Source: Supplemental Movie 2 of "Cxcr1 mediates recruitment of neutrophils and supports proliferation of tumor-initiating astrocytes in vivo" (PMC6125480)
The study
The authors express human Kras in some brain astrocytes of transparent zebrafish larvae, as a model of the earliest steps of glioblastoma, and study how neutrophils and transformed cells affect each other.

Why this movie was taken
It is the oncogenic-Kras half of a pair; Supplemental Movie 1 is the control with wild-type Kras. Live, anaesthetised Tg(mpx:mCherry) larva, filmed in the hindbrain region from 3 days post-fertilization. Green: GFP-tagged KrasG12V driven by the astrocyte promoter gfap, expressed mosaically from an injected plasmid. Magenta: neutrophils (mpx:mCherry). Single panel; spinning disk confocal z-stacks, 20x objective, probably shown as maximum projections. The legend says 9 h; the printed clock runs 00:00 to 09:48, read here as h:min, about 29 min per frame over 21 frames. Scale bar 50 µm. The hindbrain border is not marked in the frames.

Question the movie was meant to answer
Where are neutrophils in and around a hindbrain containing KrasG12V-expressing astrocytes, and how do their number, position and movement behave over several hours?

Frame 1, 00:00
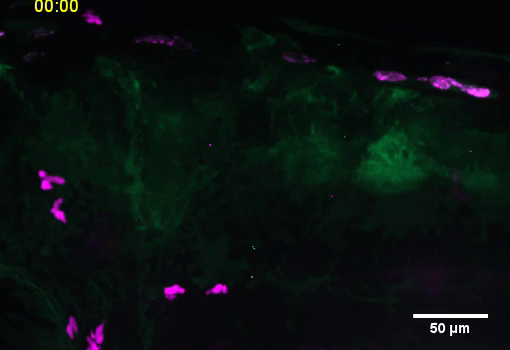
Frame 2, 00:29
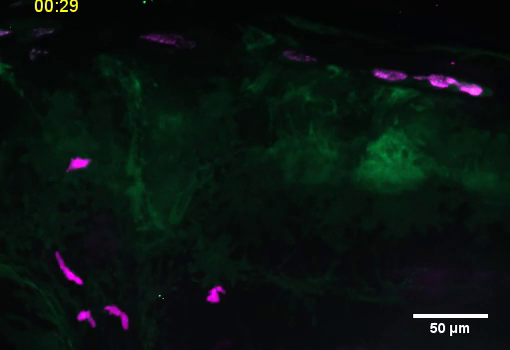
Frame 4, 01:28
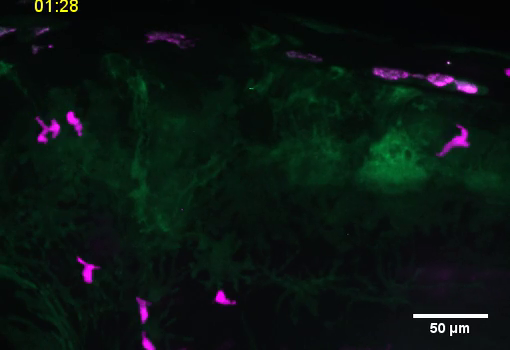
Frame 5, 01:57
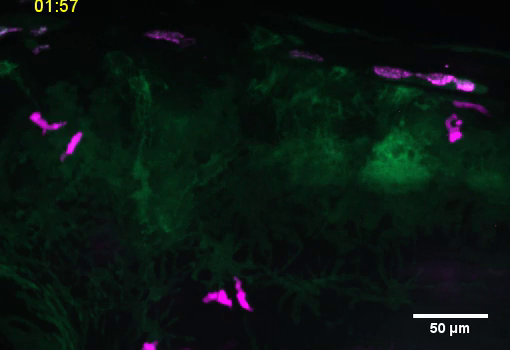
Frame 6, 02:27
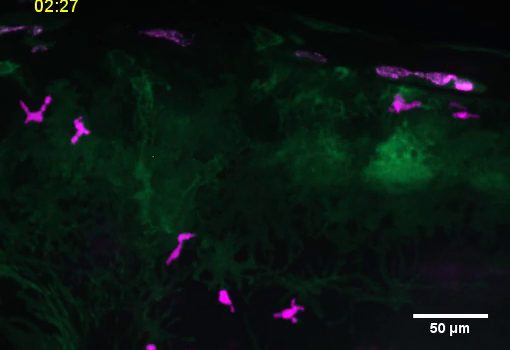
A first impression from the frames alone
A granular margin cell draws its contents into one compact, doubly fluorescent spot and leaves an emptied GFP-positive outline. Seen: the chain begins as three bright mpx-channel bodies. From about 01:28 the end body edges toward its neighbour. Between 05:23 and 06:51 it becomes a spot about 5 µm across, brighter in the GFP channel than before. A faint GFP-positive envelope stays where the body had been, and the spot persists to 09:48. Known: granular autofluorescent perivascular or pigment cells occur on the zebrafish dorsal head. Inference: possible causes are pigment or lysosome aggregation, engulfment of one cell's contents by its neighbour, or slow death of a scavenger cell. The slow start suggests a directed process over hours rather than a sudden focus change. The background does not explain these cells.

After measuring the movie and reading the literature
One glowing skin cell packs its granules together
In one of about seven granular, doubly fluorescent cells on top of one zebrafish larva's head, the glowing contents drew together over hours into a small spot, baring a faint green outline that was already there at the start; the cause is untested.

Identity and cause cannot be tested in these files: there are no z-stacks, membrane label, death marker or neutrophil-reporter-negative siblings. What follows is one event, in 1 of about 7 granular dorsal bodies of one larva.

The dorsal margin carries sessile, granular bodies that fluoresce in both channels. Three form a bright chain above the GFP-KrasG12V cluster. The first reader's event is there: the end body draws toward its neighbour and ends as a small round spot. Measured from the left body, its brightest point moves from 65 µm to 44 µm by 06:51 and 37 µm by 09:48; the kymograph shows retreat from the start. Between 05:52 and 06:51 compaction quickens: middle-plus-end area falls from 235 to 187 µm², the green peak rises from 123 to 195, and the half-height diameter falls from about 10 to 7 µm.

Two parts of the description need correcting. The gain in green is local: summed over the two bodies, green and red both fall. And the green outline is not created by emptying: it caps the end body in frame 1 and runs under the chain. The bare stretch widens from about 5 to 14 µm, then shortens to about 10. Repeated frames, drift and a chain-wide focus jump do not explain the event, but rotation of one cell in the projection could contribute.

The cells are not ordinary neutrophils, which are pure magenta and fast here. Larvae were raised in PTU. Similar ovals lie on the dorsal border in Fig 1C, where magenta is an astrocyte histone label, and in Fig 4E. Unmelanised, autofluorescent chromatophores are the likely identity. PTU-treated frog melanophores glow at 488 and 543 nm excitation and still contract, and zebrafish larvae from 3 dpf slowly aggregate pigment under light. Granule aggregation is my leading reading, at about 45%. Against it, the left body does not shrink, total signal falls, and red is stronger than the frog work predicts. Slow death with uptake by the neighbour (25%) and rotation or z-shift (20%) remain open; perivascular scavenger cells are unlikely.

The control movie has no such chain, so repetition is untestable; one upper-left cell behaves partly alike by eye. The parts of the paper I read do not mention it. The practical value is a caution: such cells appear in the neutrophil channel. Nothing ties the event to KrasG12V.

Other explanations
1. Slow death or shrinkage of the end cell, its remnant rounding up or being taken in by the middle body: about 25%. For: single-cell event, total signal falls, remnant becomes round and merges visually with the neighbour at 05:52-06:51. Against: no fragments or phagocyte seen, spot persists 3 h, cap keeps its green level. Needs a death and a membrane marker; not run, not possible.
2. Rotation, overlap or z-shift of a flat cell in the projection: about 20%. For: drift up to 13 px, the bare gap shrinks again after 08:49 and total intensity falls, nearby green-only cells change outline. Against: retraction over hours, left-body granularity stable, cap level steady. Needs z-stacks; not available.
3. Brain perivascular scavenger cells (FGPs/muLECs): about 5%. For: granular, autofluorescent, on the brain. Against: a check shows their vacuole autofluorescence in adult brains and marks autofluorescent dorsal head pigment cells as separate objects at 10-15 dpf.
4. Neutrophils or uptake from them: under 5%. Neutrophils here are pure magenta, non-granular and fast; one runs by the chain at 07:50-09:18, after the spot formed.

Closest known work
Nearest, PMC12897640 (opened): tyrosinase-deficient and PTU-treated Xenopus melanophores autofluoresce at 488/543 nm excitation and contract/disperse. Same: unmelanised, granular, fluorescent, movable contents. Differs: frog, and mCherry settings largely avoid it.
PMC3906139 (opened): zebrafish from 3 dpf show delayed melanosome aggregation under visible light. Differs: melanised fish, whole-animal pigment index.
PMC3664566 (opened): vps11 mutant larval melanophores fragment and are lost. Differs: mutant, melanised.
PMC5423774 (opened): FGPs on zebrafish brain; also marks autofluorescent pigment cells on the dorsal head.
Search results only: PMC1657052, PMC13522565.
Left as new: only a single-cell, hours-long fluorescent view of one such compaction, with local whitening, in one fish.

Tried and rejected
Chain-wide focus jump or repeated frames: not supported. Pure field drift: rejected by measuring against the left body. Net rise in GFP: rejected, integrated green falls. Outline as a newly emptied shell: rejected, present in frame 1. The first gap script failed at frame 6, where a neutrophil merges with the mask; in the rewrite frame 6 area is inflated and frame 20 may include the adjacent neutrophil, so neither was used. The tracking follows the obvious retreat on the kymograph, so the method detects a visible case.

